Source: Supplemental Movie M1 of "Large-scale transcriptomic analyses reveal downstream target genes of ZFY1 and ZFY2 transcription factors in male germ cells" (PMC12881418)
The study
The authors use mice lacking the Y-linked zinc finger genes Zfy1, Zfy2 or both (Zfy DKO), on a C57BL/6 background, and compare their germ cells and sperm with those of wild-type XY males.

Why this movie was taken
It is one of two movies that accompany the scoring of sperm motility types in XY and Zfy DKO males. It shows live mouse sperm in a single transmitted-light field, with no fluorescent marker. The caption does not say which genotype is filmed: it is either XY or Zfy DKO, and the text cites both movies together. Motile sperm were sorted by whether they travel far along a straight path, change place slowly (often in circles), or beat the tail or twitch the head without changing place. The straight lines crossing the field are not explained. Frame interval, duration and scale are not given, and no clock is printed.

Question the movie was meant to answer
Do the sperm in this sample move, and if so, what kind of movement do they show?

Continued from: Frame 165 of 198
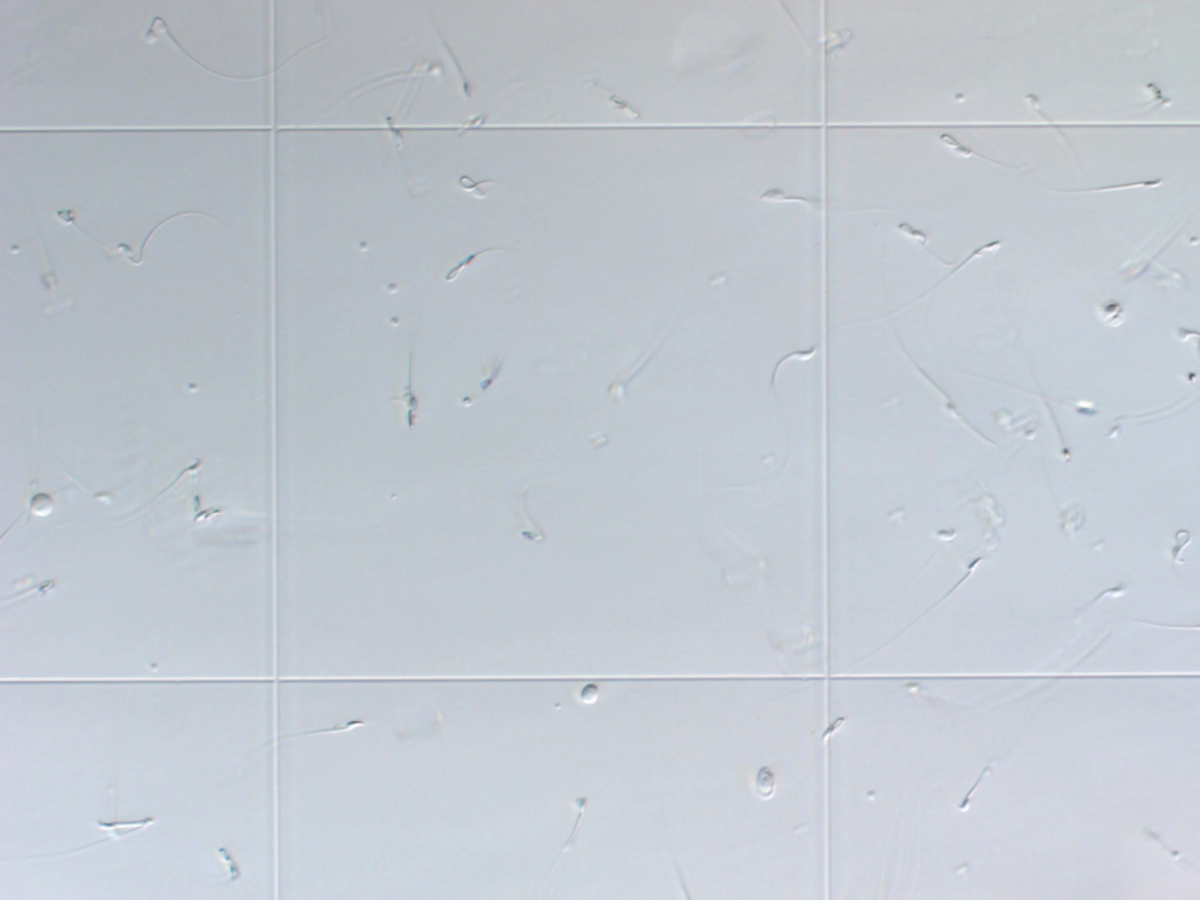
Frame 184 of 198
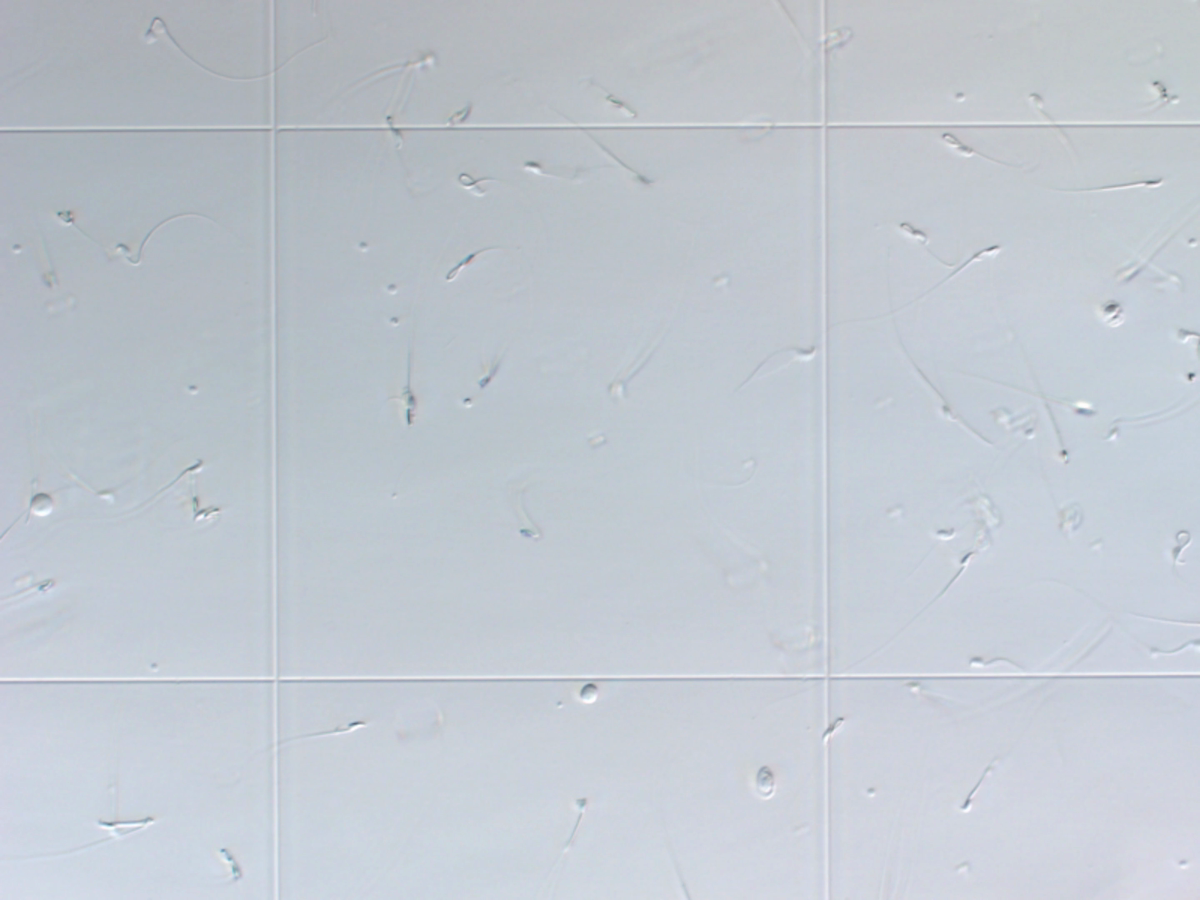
Two progressive swimmers now meet and pass in the central square, their flagella powering both along nearly opposite courses. The level swimmer keeps its heading and gains well over one tail length. The sperm from the top edge runs obliquely down and across for about one. Their heads briefly overlap, then separate with each still on its own side of its trailing tail, so neither sticks nor reverses; they may have crossed at different depths. Two cells beside the top-edge sperm's track shift slightly backward, consistent with its tail driving fluid behind it.

A sperm from the lower-right corner gains more than one tail length up and across, though it blurs partway and is harder to follow. The lower central sperm gains at least a third and reaches the right edge. The blurred upper-right swimmer can no longer be identified confidently.

The attached sperm cycles between arched, nearly straight and S-shaped without travelling, so its beat persists. Most looped cells remain still, and no circle is completed.

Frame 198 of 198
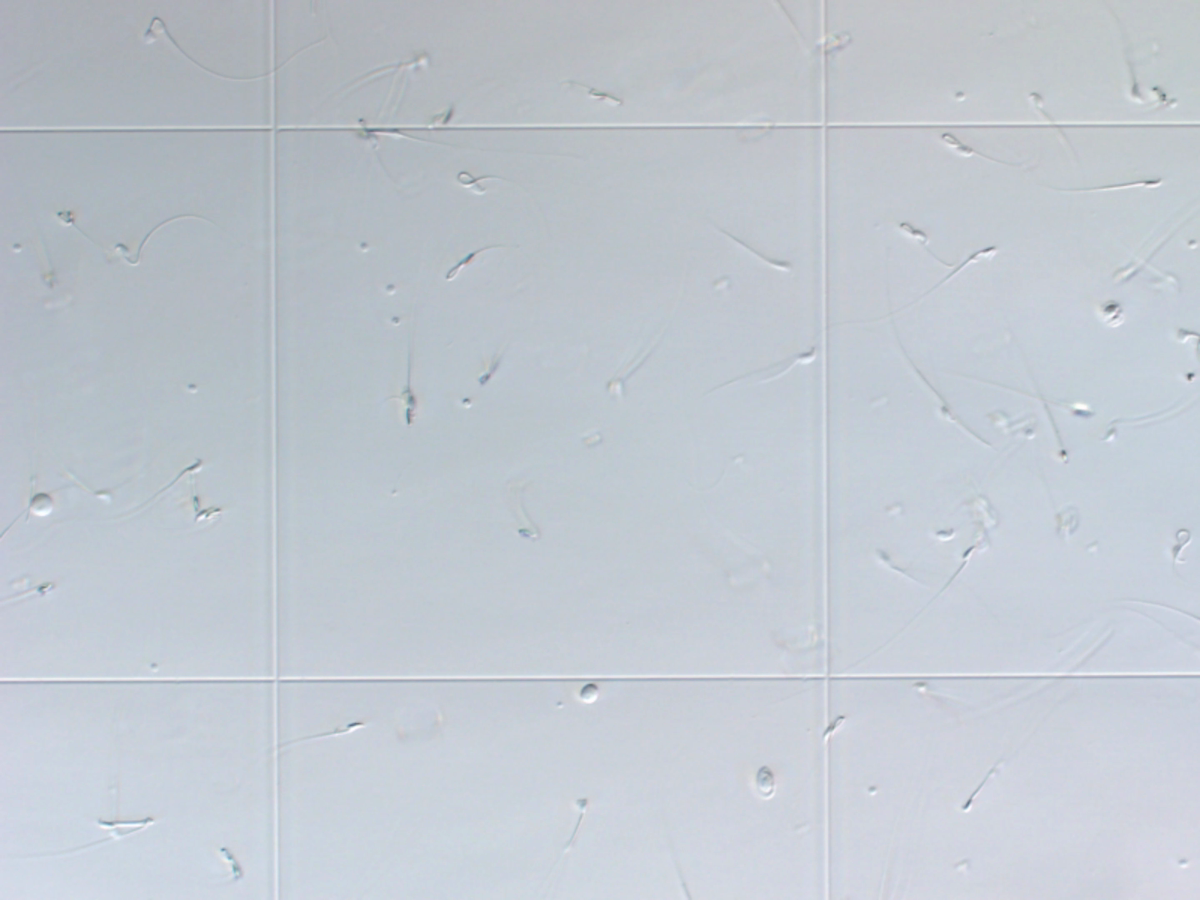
The sample ends with active axonemes still driving progressive swimming. The level swimmer gains about two-thirds of a tail length and runs into an immobile cell at the upper grid line; that cell stays put until contact, then shifts along the swimmer's heading, showing thrust enough to displace a loose cell. The top-edge sperm gains about as much, its tail alternating between hooked and straight while its head swings about a steady course. The lower-right sperm zigzags past the clump by a similar distance, and another enters from the top right and reaches a still cell. Small out-of-focus bodies creep slightly, much less than these swimmers travel.

The attached sperm still bends and straightens without travelling, so failed progress need not mean a failed motor. Its tail, which first reached into the right-hand square, now points into the central square: it has pivoted about 120 degrees one way around its held head. Most looped cells show no propulsion, though their viability is unknown. The movie therefore shows progressive, beating-in-place and immotile sperm, but no completed circle. With genotype unstated, it cannot by itself reveal what losing ZFY1 and ZFY2 does.

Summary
Each motile sperm propels itself with flagellar bending waves; in sperm generally, ATP-powered dynein sliding along the axoneme makes these waves. No clock is given, so times here are frames. In frames 1–22, several sperm swim on different headings while nearby cells stay put, which rules out flow as the cause. Over frames 31–63, swimmers keep advancing while their heads swing from side to side, and some pass through groups of cells. One bends its course steadily by about 70 degrees from early in the movie until it leaves near frame 60. The fastest sperm turns sharply around frame 58, meets another head-on at frame 76, passes it by frame 91, and then curves gradually, in the same sense, until it leaves. From frames 137 to 198 new swimmers enter, and one holds a nearly level course until it displaces an immobile cell. A lower central sperm beats strongly but gains less ground, because much of its motion is sideways. Throughout, one sperm beats around a nearly fixed head; mainly between frames 52 and 146 it also pivots about 120 degrees one way around that head. Most looped or angled sperm show no propulsion.

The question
Yes, the sample contains motile sperm. Progressive swimming is clear in frames 14–63 and again in 137–198; the level swimmer in 146–198 is the best example. Beating without progress is clear in the attached sperm from frame 4 to the end. Many other sperm do not move visibly. Slow circling is not shown: two swimmers follow wide arcs, but both leave the field before a circle could close. The movie therefore answers the question clearly for whether sperm move, but only partly for the types and their proportions.

The genotype is unstated. In the companion movie only one sperm travels, slowly, and published Zfy double knockouts had about 1% motile sperm against 86% in wild type (PMC5287576). So many progressive swimmers suggest that this field is the XY sample, although that study saw hairpin tails only in double knockouts, and looped tails occur here. This is an inference; one field cannot show what losing ZFY1 and ZFY2 does.

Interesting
First, the attached sperm keeps beating and slowly pivots around its head. Its motor clearly works, so adhesion probably prevents travel, and scoring by displacement could mistake sticking for poor motility. Tethered mouse sperm that cannot roll are known to spin in this way (PMC4354980). I am fairly confident, though the contact is not visible. Non-stick chambers or gentle release by flow would test this.

Second, two swimmers curve in opposite senses, whereas the level swimmer's head alternates between broad and narrow as it holds its course. In other mouse sperm, rolling averages out a lopsided beat, and non-rolling cells circle in a sense set by which face of the head is down (PMC4354980). The same rule may apply here, but this is tentative, since contacts or glass could also steer them. High-speed, three-dimensional tracking of head orientation and waveform would separate these.

Third, most looped or sharply angled sperm are still, but so are some straight-tailed ones. Folding may block wave travel, or may accompany cell death, osmotic swelling or faulty assembly. The association is only moderately supported. Viability dyes, osmolality changes, electron microscopy and ATP-driven reactivation of demembranated sperm could distinguish these, compared between genotypes.

